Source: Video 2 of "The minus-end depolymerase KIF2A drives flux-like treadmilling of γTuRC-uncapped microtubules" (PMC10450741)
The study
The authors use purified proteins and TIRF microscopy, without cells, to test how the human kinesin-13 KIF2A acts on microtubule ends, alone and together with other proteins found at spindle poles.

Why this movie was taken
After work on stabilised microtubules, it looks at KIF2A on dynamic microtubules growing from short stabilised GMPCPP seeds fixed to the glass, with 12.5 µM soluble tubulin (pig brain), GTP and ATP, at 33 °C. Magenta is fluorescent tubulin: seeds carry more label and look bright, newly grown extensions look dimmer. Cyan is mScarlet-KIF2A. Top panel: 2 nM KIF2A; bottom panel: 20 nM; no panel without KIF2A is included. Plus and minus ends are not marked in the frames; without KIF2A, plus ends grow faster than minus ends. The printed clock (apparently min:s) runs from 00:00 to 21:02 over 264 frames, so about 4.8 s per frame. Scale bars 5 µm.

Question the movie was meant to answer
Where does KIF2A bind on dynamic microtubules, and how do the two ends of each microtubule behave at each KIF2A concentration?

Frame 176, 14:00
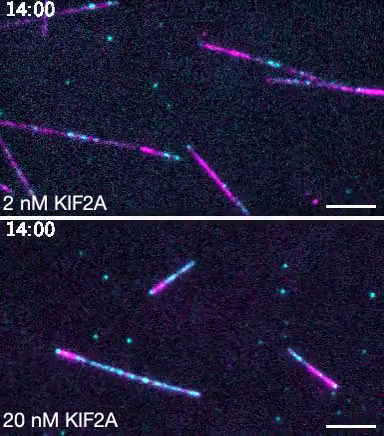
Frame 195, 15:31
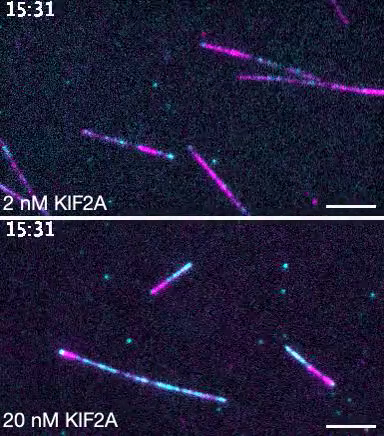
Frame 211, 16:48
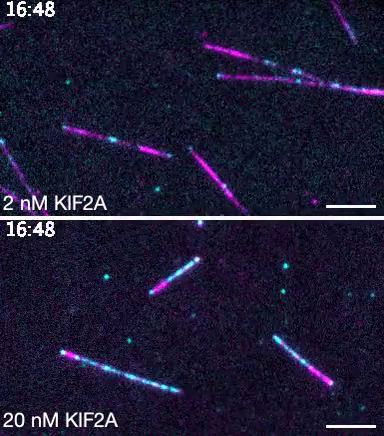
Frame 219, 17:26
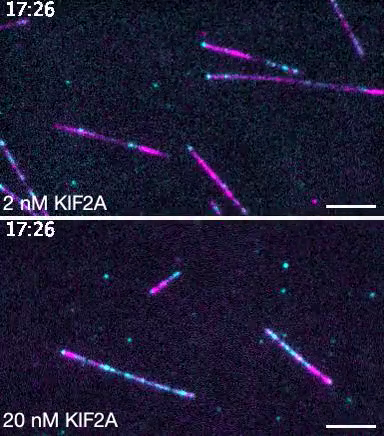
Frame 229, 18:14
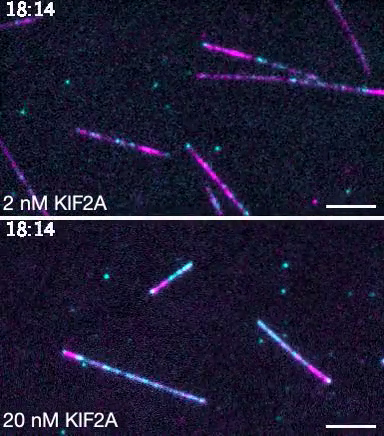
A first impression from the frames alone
Successive collapses stop close to the same place, suggesting a lasting rescue-competent lattice site. Seen: the lower-right plus end stops near 14:14 with about 1-1.5 µm of extension, regrows for over 5 min, collapses again at 19:45-20:00 and stops apparently within about half a micrometre of the earlier site. The upper plus end halts on a short coated stub at about 14:14, 17:07 and 20:04, also in a narrow zone. The innermost stub survives between collapses, so it is old lattice. Inference: a durable feature such as a GTP-like island, repaired defect, glass contact or tight KIF2A patch could stop shrinkage repeatedly. Known: GTP-like islands have been linked to rescue in other assays. Few events, so coincidence is possible.

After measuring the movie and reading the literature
Old lattice, not one site, favours rescue
In this movie two of three repeat halts of shrinking microtubules fall in newly rebuilt polymer, so one lasting spot in the wall cannot explain them; in a sister movie, 20 of 32 later halts lie at or inside the polymer that survived the previous collapse, twice the number expected, in a small hand-picked sample.

A shrinking microtubule end sometimes recovers before reaching its seed: a rescue. The first reader saw two microtubules at 20 nM KIF2A recover repeatedly near one place and proposed a lasting rescue site in the wall.

The tests that went against this come first. Among six successive stop pairs on three microtubules in this movie, one lies within 0.35 µm, no more than shuffled depths predict (p=0.66). And of the three repeat stops on the two named microtubules, two lie in polymer that had been lost and rebuilt since the previous stop; the third ran past the earlier site. A persistent structure in the wall cannot explain two of three.

The halts themselves are real: 1.37, 0.79 and 1.44 µm from the seed boundary on the upper microtubule, and 1.36 and about 1.9-2.2 µm on the lower right. Under a uniform null the upper three are tighter than expected (p=0.036), the lower-right two are not (p=0.18). Two upper stops coincide within error despite lattice replacement, so a glass contact is not excluded. No KIF2A or tubulin peak marks six of six sites, and a published kymograph without KIF2A shows paired stops as well. Rescues came later and from longer extensions, 7 of 14 collapses; shrinkage slowed towards the seed, though simulation shows this alone does not make stops cluster.

The gamma-TuRC movie (V4) was the only other testable one. There 12 of 32 successive pairs fell within 0.35 µm, on 8 of 9 microtubules; 20 of 32 did not. Counting rescues per micrometre traversed shows a zone rather than a site: 0.24 per µm in regrown polymer, 1.19 near the previous stop and 2.27 deeper, in lattice that survived the earlier collapse. Controlling for microtubule and depth, 20 rescues fell at or inside the previous stop against 10.2 expected, while the previous site alone is marginal (p=0.05).

What is seen is an association in nine hand-picked survivors. Selection hides total losses, and ageing, light damage and repair are untested. The 0 nM panel has four pairs, so KIF2A's role is undecided.

The paper plots such kymographs (Figs 2B, 4C, S3) without measuring rescue position. Nearest is PMC3260198, where engineered GMPCPP islands induce rescue; left as new is a possible excess in untreated surviving lattice. Decisive next steps: trace every microtubule blind, including those lost, and vary the light dose.

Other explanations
1. One durable lattice site: about 5% for these microtubules. For: upper 215 stopped in surviving stub. Against: 2 of 3 repeat stops are in lattice that did not exist at the previous stop; in V4 rescue is not higher at the previous site (1.19 per µm) than in deeper old lattice (2.27 per µm).
2. Glass contact, which outlives lattice loss: about 12%. For: upper stops at 1.37 and 1.44 µm coincide within error although the lattice between was replaced. Against: upper 215 passed through; lower-right stops differ by 0.55-0.8 µm; four earlier upper collapses ran on to the seed. Surface contact is not imaged.
3. KIF2A patch: about 3%. Against; 0 nM kymograph.
4. Old lattice, by age or light exposure, resists shrinkage as a zone: about 15% here, and the favoured reading of V4. For: checks. Against: 2 of 3 repeat stops here are in newer lattice; shrink speed shows no relation to lattice age (rho=-0.14). Light dose not varied.
5. Tracking artefact: rejected for existence of the stops, plain in raw kymographs; it does affect the exact lower-right position.

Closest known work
PMC3260198 (opened, passages) is nearest: engineered GMPCPP-containing islands reproducibly induce rescue. Same: where an end is rescued depends on the lattice. Differs: islands were put in; no kinesin-13; no comparison of old and regrown lattice in the passages read.
PMC13229199 (opened, passages): spastin-damage repair with GTP-tubulin promotes rescue and slows depolymerisation. Differs: enzyme-made damage.
PMC7280784 (opened, passages): in tubulin alone 19% of laser-severed plus ends are rescued on the lattice, so unaided rescue is ordinary.
PMC7423891 (abstract only): islands slow depolymerisation. Aumeier 2016 was seen only as a citation. Left as new: a possible excess of rescue in lattice that survived an earlier collapse, without added islands or damage.

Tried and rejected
Wrong coordinates in a check, redone in a check. Came out negative: main-movie pair clustering (1 of 6, p=0.66); KIF2A or tubulin peak at stops; lattice age against shrink speed (rho=-0.14); slowing as sole cause of clustering; the exact previous site as special once microtubule and depth are controlled (p=0.05; rate higher deeper than at the site). Static spot as obstacle on lower right: earlier ends cross it. A check's speed-distance rho of 0.78 included intervals containing the stop; 0.64 from a check is used. Auto-trace of V4 '40a' failed, retraced. Shuffle p of 0.0001 overstates: loss scales with regrowth (rho=0.77) and early long/late short cycles are not exchangeable; hence the stratified test.

